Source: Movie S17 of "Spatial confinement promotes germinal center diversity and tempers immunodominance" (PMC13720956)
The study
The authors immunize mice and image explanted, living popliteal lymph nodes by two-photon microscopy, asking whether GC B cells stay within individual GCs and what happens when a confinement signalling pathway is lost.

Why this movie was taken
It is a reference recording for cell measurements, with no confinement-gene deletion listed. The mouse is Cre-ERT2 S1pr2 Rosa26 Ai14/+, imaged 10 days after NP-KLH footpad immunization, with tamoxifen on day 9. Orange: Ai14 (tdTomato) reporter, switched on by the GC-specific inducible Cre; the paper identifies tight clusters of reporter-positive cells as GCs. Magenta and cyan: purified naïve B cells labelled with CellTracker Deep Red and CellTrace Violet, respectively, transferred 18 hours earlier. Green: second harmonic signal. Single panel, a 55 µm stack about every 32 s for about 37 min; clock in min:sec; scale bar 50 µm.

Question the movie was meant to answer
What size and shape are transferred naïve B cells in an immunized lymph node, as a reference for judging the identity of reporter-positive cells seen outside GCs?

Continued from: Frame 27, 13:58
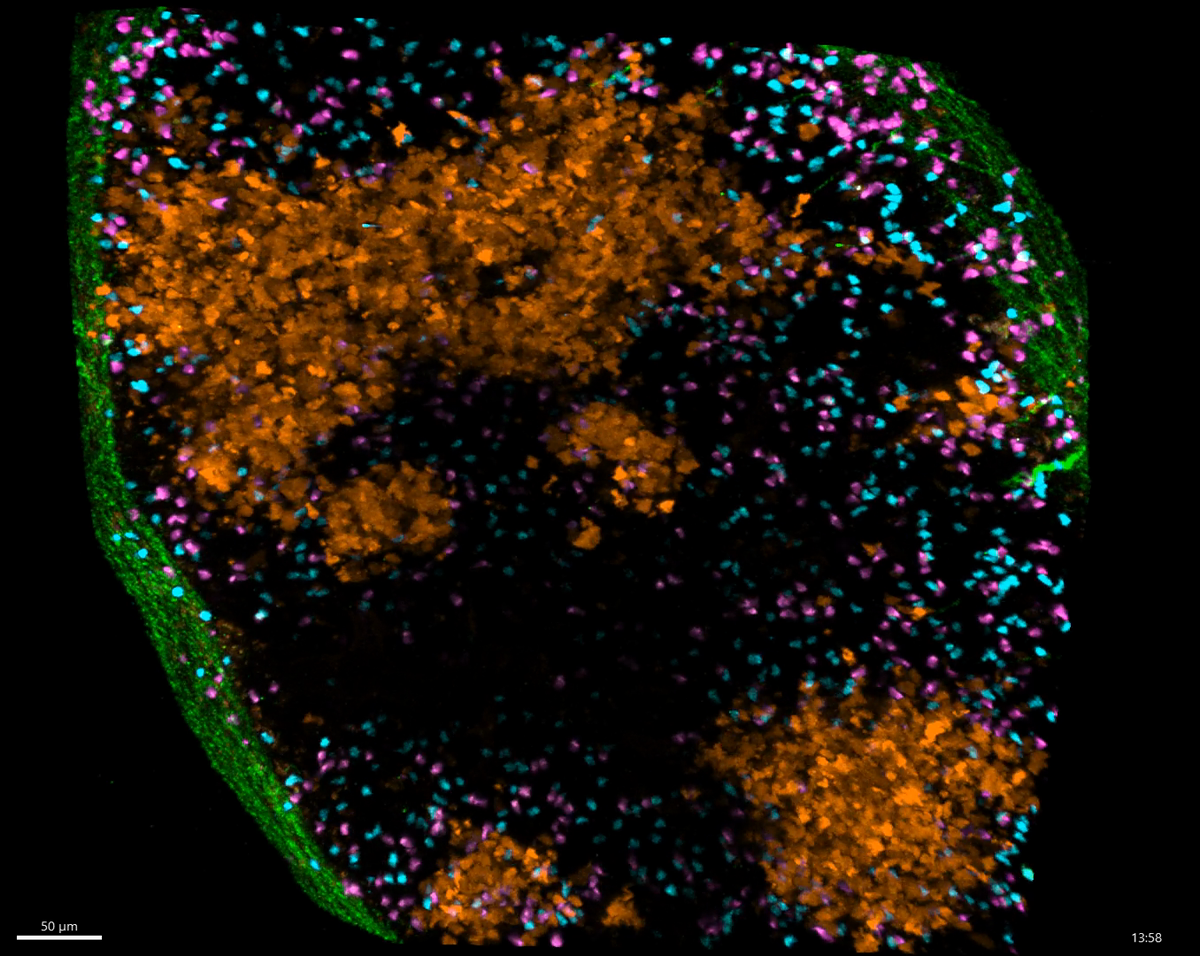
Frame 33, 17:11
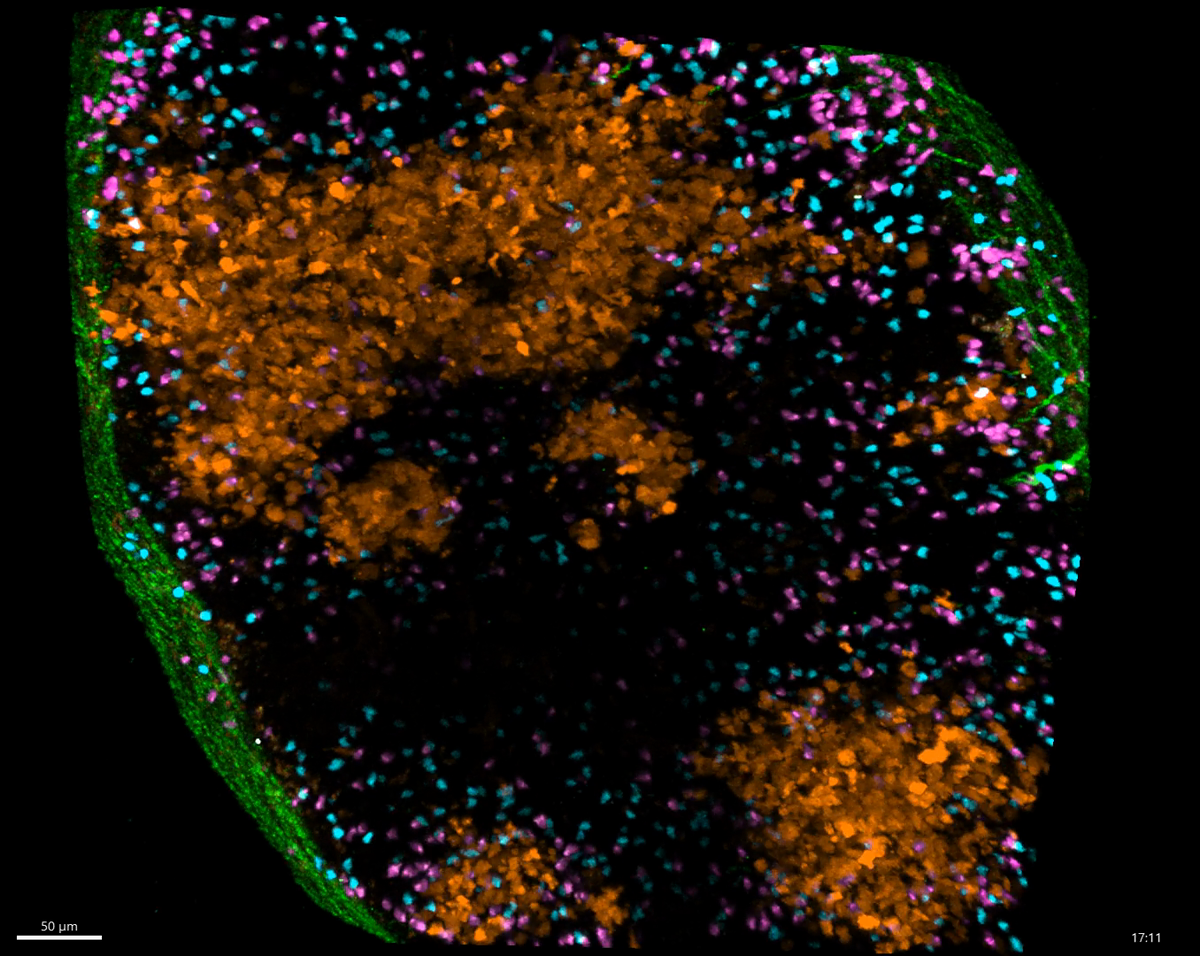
Naïve B cells are behaving as independent scanners, even when they briefly line up. Between the large GC's arm and the capsule, Violet-labelled cells formed a single file about 40 µm long, held it for about a minute, then scattered. They may have shared a stromal strand, though chance alignment is possible. Each stayed small and compact, so the size yardstick survives crowding.

The stretched bright cell pulled in against the edge of the GC's arm for about 1.5 minutes, and then what appears to be the same cell stretched out again and stood clear of it. An encounter with the GC edge therefore need not end in joining it, although projection cannot show whether the cell went in. At the outer end of the loose file, a large, dim, rounded reporter-positive cell has held its place for about two minutes.

The large GCs kept their borders, and the reporter-free gap persists with cells shuffling around it.

At the capsular group, combined dye signal reappeared on a spot that has barely moved for about 2 min. Overlap remains likely, but engulfed material is again possible there.

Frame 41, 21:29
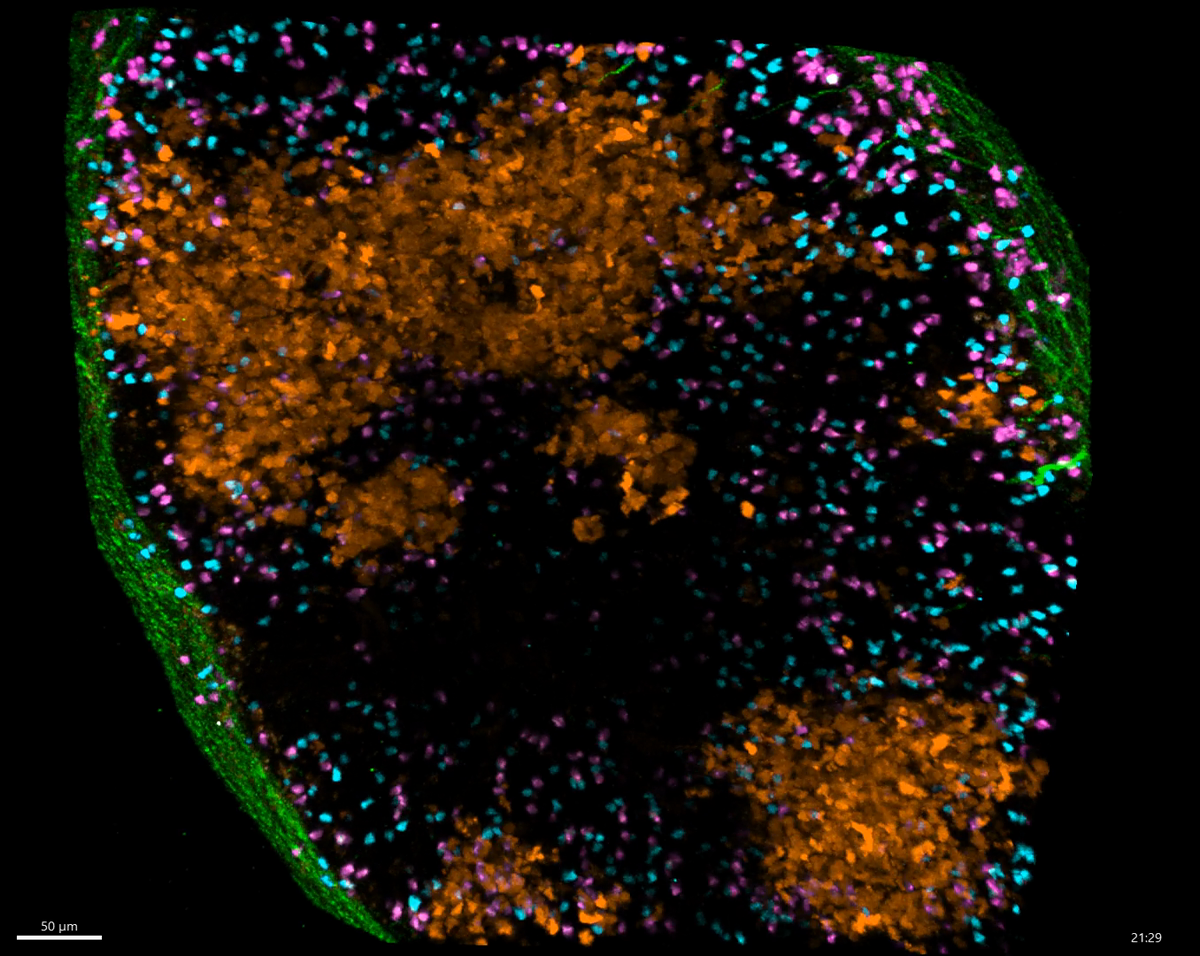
Reporter-positive cells outside the GCs are still crawling through the naïve-rich tissue, and the longest path so far leads away from a GC. The bright cell that had stood off the large GC's arm moved about 35 µm in under four minutes, roughly 9 µm/min, into the naïve crowd beneath the capsule, stretching and shortening on the way. It ended against a large, dim reporter-positive cell that had not moved, either touching it or overlapping it in depth. It had been at the GC edge shortly before, so this is the nearest thing yet to an exit, but an origin inside the GC was not seen. The loose file off the arm persists.

A bright, compact reporter-positive cell appeared about 35 µm from the small central GC, first as a sliver and then whole, and barely moved. Direct exit would demand unusually fast crawling, so entry from another depth is likelier. The GC's bright margin cells became ragged but stayed attached.

At the capsular group, combined dye signal left its spot after about 18:48, which again favours overlap over engulfed material. The large GC's reporter-free gap persists. Naïve cells stay small and compact, so the yardstick holds.

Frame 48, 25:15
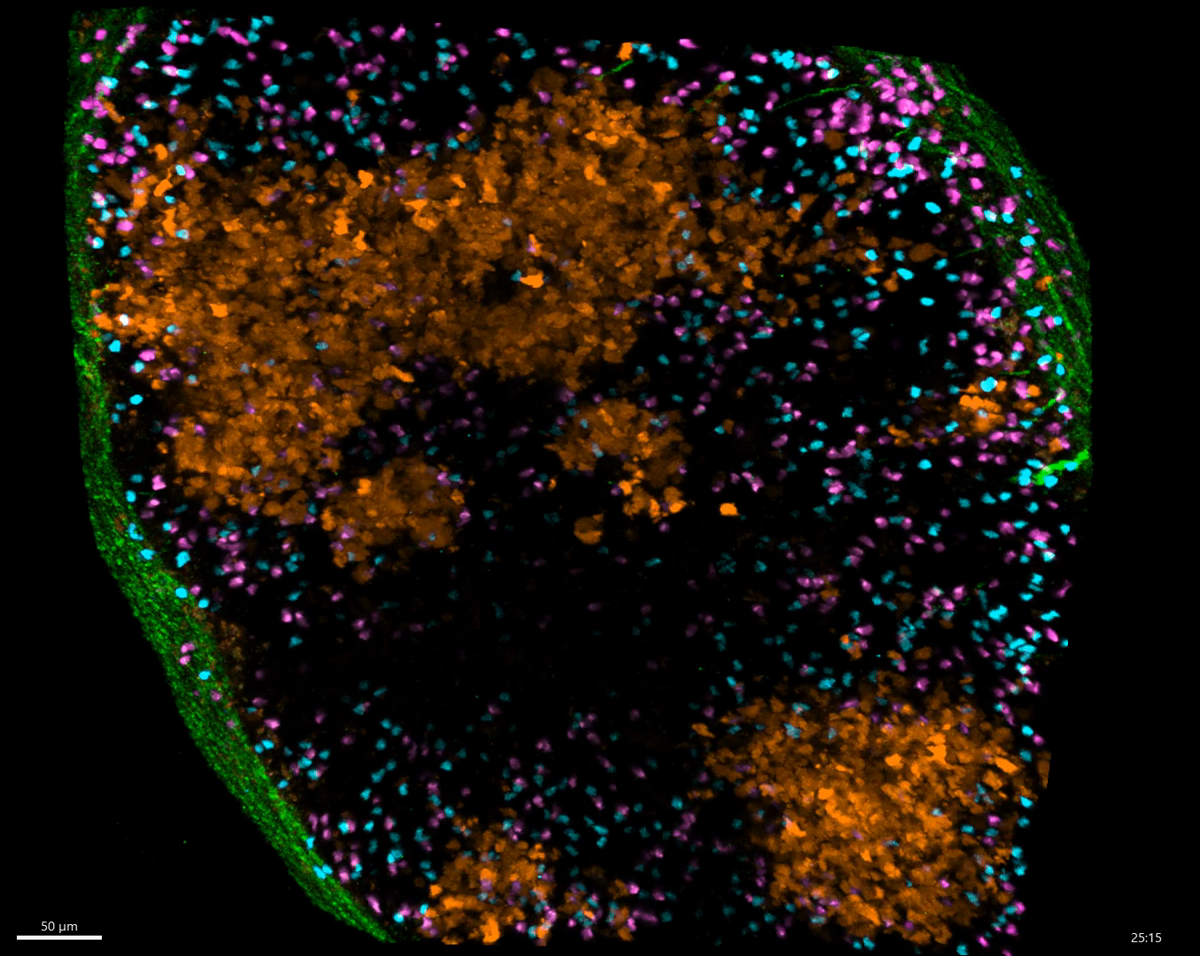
Reporter-positive cells outside the GCs are showing two behaviours, slow crawling and staying put, while naïve B cells stream past both. The bright, compact cell beside the small central GC, nearly still in my last note, crept about 10 µm toward the cluster at roughly 3 µm/min. It kept its compact shape and has not touched the GC, so this could be a return or just local wandering.

In contrast, a large, dim, rounded reporter-positive cell at the end of the arm's loose file held its place throughout, as did a similar one among the subcapsular naïve cells. At about 10–13 µm across, both are clearly larger than their naïve neighbours, which fits activated blasts, though macrophages holding reporter remain possible. The rest of the file became patchier, with no steady outward march.

Combined dye signal near the file was brief and naïve-sized, again suggesting overlap. The large GCs and the reporter-free gap persist, so the size yardstick holds.

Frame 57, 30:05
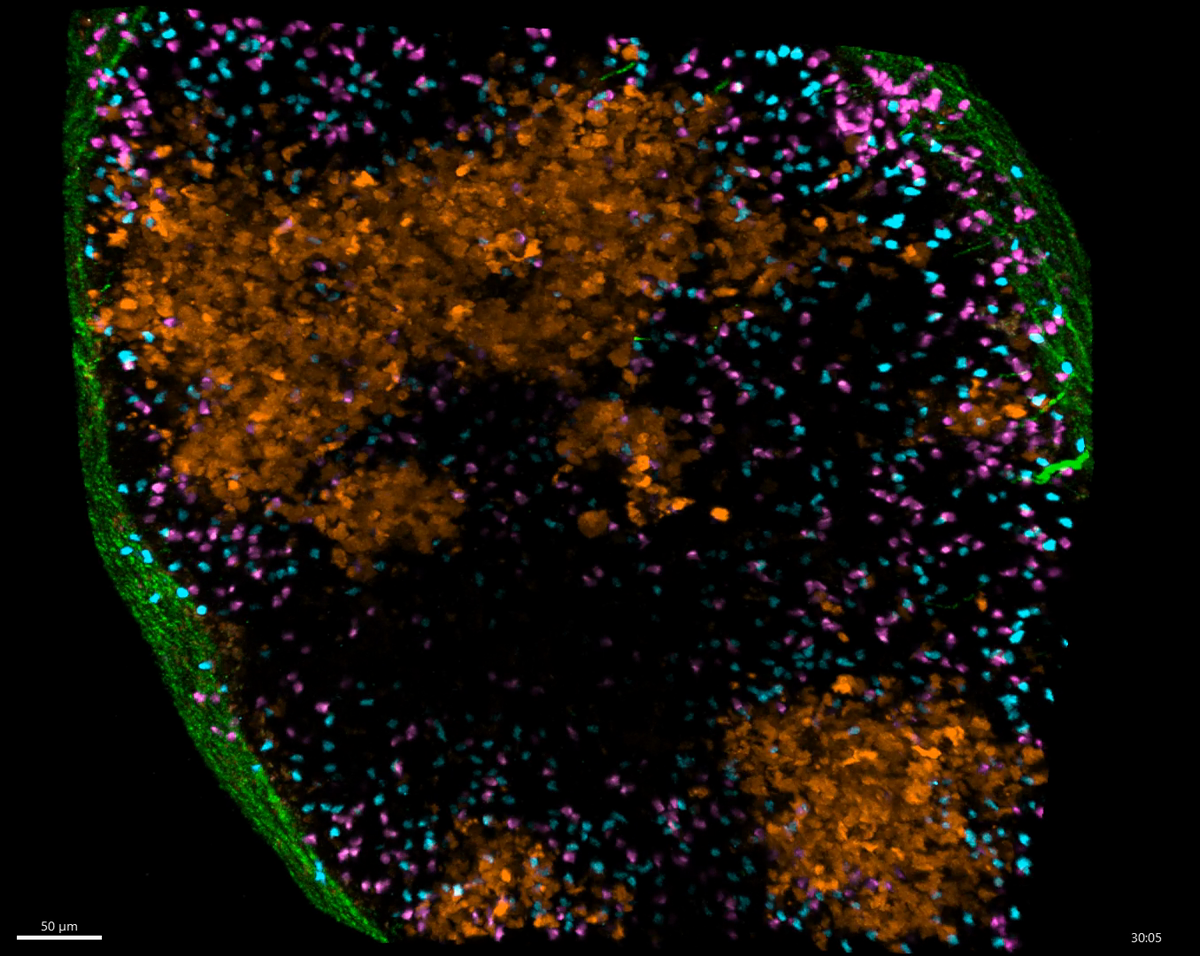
Reporter-positive cells outside the GCs are moving in starts and stops. The bright, compact cell beside the small central GC crept another 7 µm or so toward the cluster in the first 1.5 minutes, then stalled for about three. A margin cell now points toward it, but a gap remains, so this pause is neither re-entry nor evidence of attraction.

At the tip of the arm's file, the large dim cell is still in place. Violet-labelled naïve cells passed over it from about 26:52, then a smaller, brighter reporter-positive cell came to lie against it, which makes it hard to see but does not move it. Such long residence suits a sessile cell, perhaps a macrophage, better than a crawling lymphocyte.

The capsular group loosened and lost its brightest patch, consistent with cells dispersing locally or in depth. Within its broad dim part, a small Violet-labelled body stayed within a few micrometres throughout, unlike the naïve cells around it; it may be a held or resting naïve cell, one lying deeper, or engulfed material.

Deep Red-labelled naïve cells crowded together beneath the capsule until some outlines merged. Overlap there could exaggerate cell size, so separated naïve cells, still small and compact, make the better reference. The large GCs kept their borders.

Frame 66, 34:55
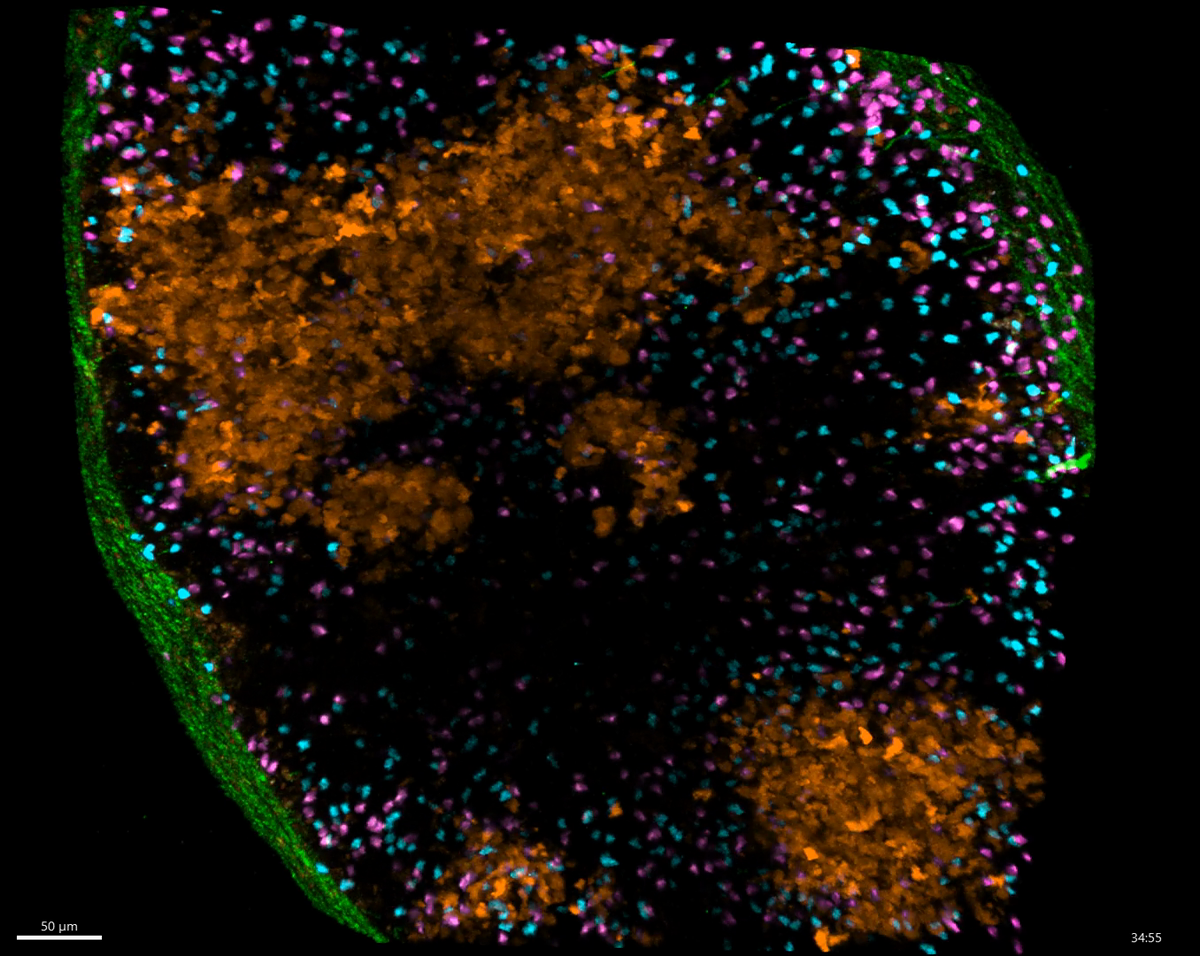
The GCs remain distinct while cells between them move in and out of view, so this interval gives no clear case of exit or return. The bright reporter-positive cell beside the small central GC shifted only about 5 µm, slightly away from it, by 31:42, and at 32:14 only a faint remnant lay at the same spot. Joining the cluster would have required about 20 µm in half a minute, implausibly fast crawling, so it probably left the imaged depth. The GC's margin cells kept their brightness at that moment, so the cell itself probably moved in depth, not the whole view.

At the tip of the arm's file, the large dim cell stays put while smaller bright reporter-positive cells and naïve cells come and go over it.

The capsular group brightened as cells bunched, then spread again, and from about 32:46 one bright compact cell on its lower side crawled about 14 µm toward the capsule. The small Violet-labelled body in the group brightened and began to shift, as a naïve cell overlying it would, which counts against engulfed material.

The Deep Red-labelled naïve crowd beneath the capsule loosened into separate small, compact bodies, confirming that the merged outlines came from crowding and that the size yardstick holds.

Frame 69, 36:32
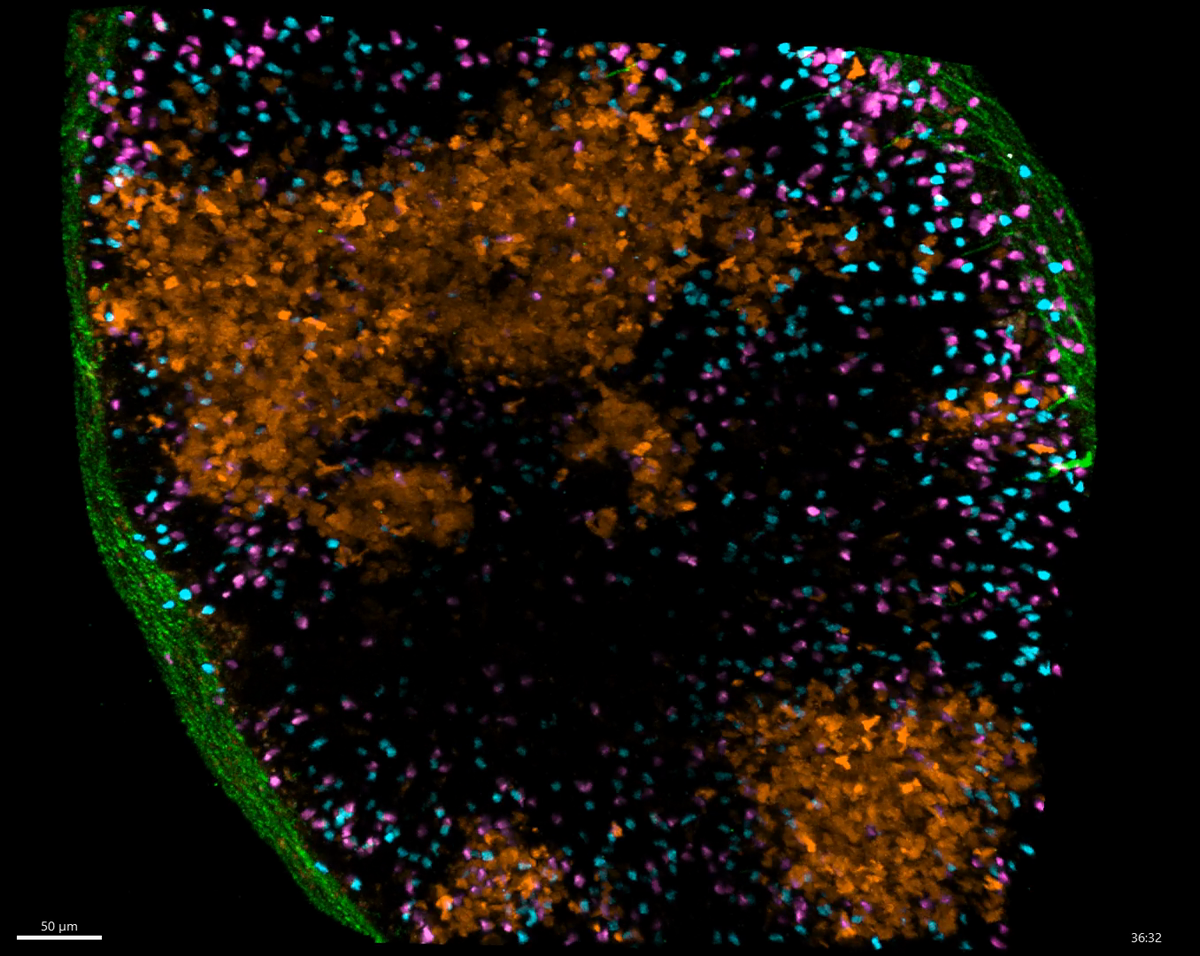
The GCs end the recording as distinct clusters while reporter-positive cells outside them are still crawling. At the capsular group, the bright cell already heading for the capsule moved about 12 µm further in roughly 1.5 minutes and stretched from a compact body into a bar about 15 µm long, another case of the crawling cycle seen earlier. Just under the capsule, another reporter-positive cell spread into a triangle clearly larger than the naïve cells touching it.

The arm's file became patchier, and Violet-labelled cells gathered over its large dim cell until it was almost hidden, as happened before without its moving. The small GC's ragged upper lobe could reflect reshuffling or a slight depth change.

Naïve cells stayed small and mostly compact throughout, so clearly larger reporter-positive cells are unlikely to be resting naïve B cells. Size alone cannot separate GC B cells from other activated cells, and without tracks 37 minutes cannot exclude rare exit.

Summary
Ten days after immunization, this lymph node holds two neighbouring populations that use the tissue differently. Reporter-positive cells, mainly GC B cells, are packed into GCs, while transferred naïve B cells of both dyes scan the surrounding tissue and crowd beneath the capsule. From other work, CXCL13 draws naïve cells into follicles and S1PR2 helps hold GC B cells in clusters.

The large GCs kept their outlines from 0:00 to 36:32 although their cells reshuffled; the small central GC changed repeatedly, from crescent at 2:09 to fuller at 11:17 and ragged again by 13:58. Outside GCs, some reporter-positive cells crawled by stretching and retracting, at about 6–9 µm/min. The clearest stepped off the large GC's arm by 4:18, returned to its edge near 15:00, and apparently moved off again, travelling about 35 µm toward the capsule by 21:00. Others crept or stayed put. Separated naïve cells moved at a median of about 5–7 µm/min, near the 7.9 µm/min reported for this node (PMC9627044).

I saw no clear transfer between GCs, but exit or return cannot be excluded: the view is a projection, and the node's outline spread by up to about 20 µm on one side, a sign of slow drift or depth change. Reporter brightness fell by about a third while the dyes changed little, probably bleaching, so dimming is not a response.

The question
The movie answers this clearly for naïve cells and partly for reporter-positive ones. Separated naïve B cells of both dyes are small, about 5 µm across at half brightness (90% between 3.6 and 7 µm; a little more by eye), and round to slightly oval, with a long axis near 6 µm that rarely exceeds 9–10 µm as they crawl. Frames at 0:00, 6:27, 13:58 and 36:32 show this among GCs and under the capsule. Crowded Deep Red-labelled cells near 25:15–30:05 can look falsely large.

Many reporter-positive cells are larger or more irregular: nearly half of the separate reporter-positive outlines exceed 7 µm, against about one in twenty naïve cells. The 10–13 µm cells at 25:15 are therefore unlikely to be resting naïve cells. Compact ones remain ambiguous, some outlines may join neighbours in projection, and size cannot separate GC B cells from other activated cells. Three-dimensional measurements are needed.

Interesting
A reporter-free gap about 20 µm across inside the large GC was present from 0:00 to the end, changing outline while cells moved around it and a few naïve cells lay at its edge. It could hold a tingible-body macrophage, a cell type that stays in place in living GCs (PMC7614509), or unlabelled cells between two lobes. I am confident it persists, less so about its content; staining for CD68 and MerTK would test this.

Reporter-positive cells scattered outside GCs differ in behaviour: some crawl as bars, while others are large, rounded and nearly still, such as the body below the small GC, about 14 µm across, from 0:00 and the dim cell at the tip of the arm's file from 15:35 to 34:55. They may include activated B cells, follicular helper T cells and macrophages with engulfed reporter. The difference is clear, the identities are guesses; tracking followed by staining for B220, CD4, GL7 and CD68 would sort them.

Deep Red-labelled naïve cells crowd beneath one stretch of capsule, outnumbering Violet-labelled ones there by about 1.5 to 5 times from 0:00 to the end, against about 1.2 times across the field. This could reflect a local niche, or poorer Violet detection or unequal transfer. I am confident of the pattern only; swapping dyes and counting by depth would test it.

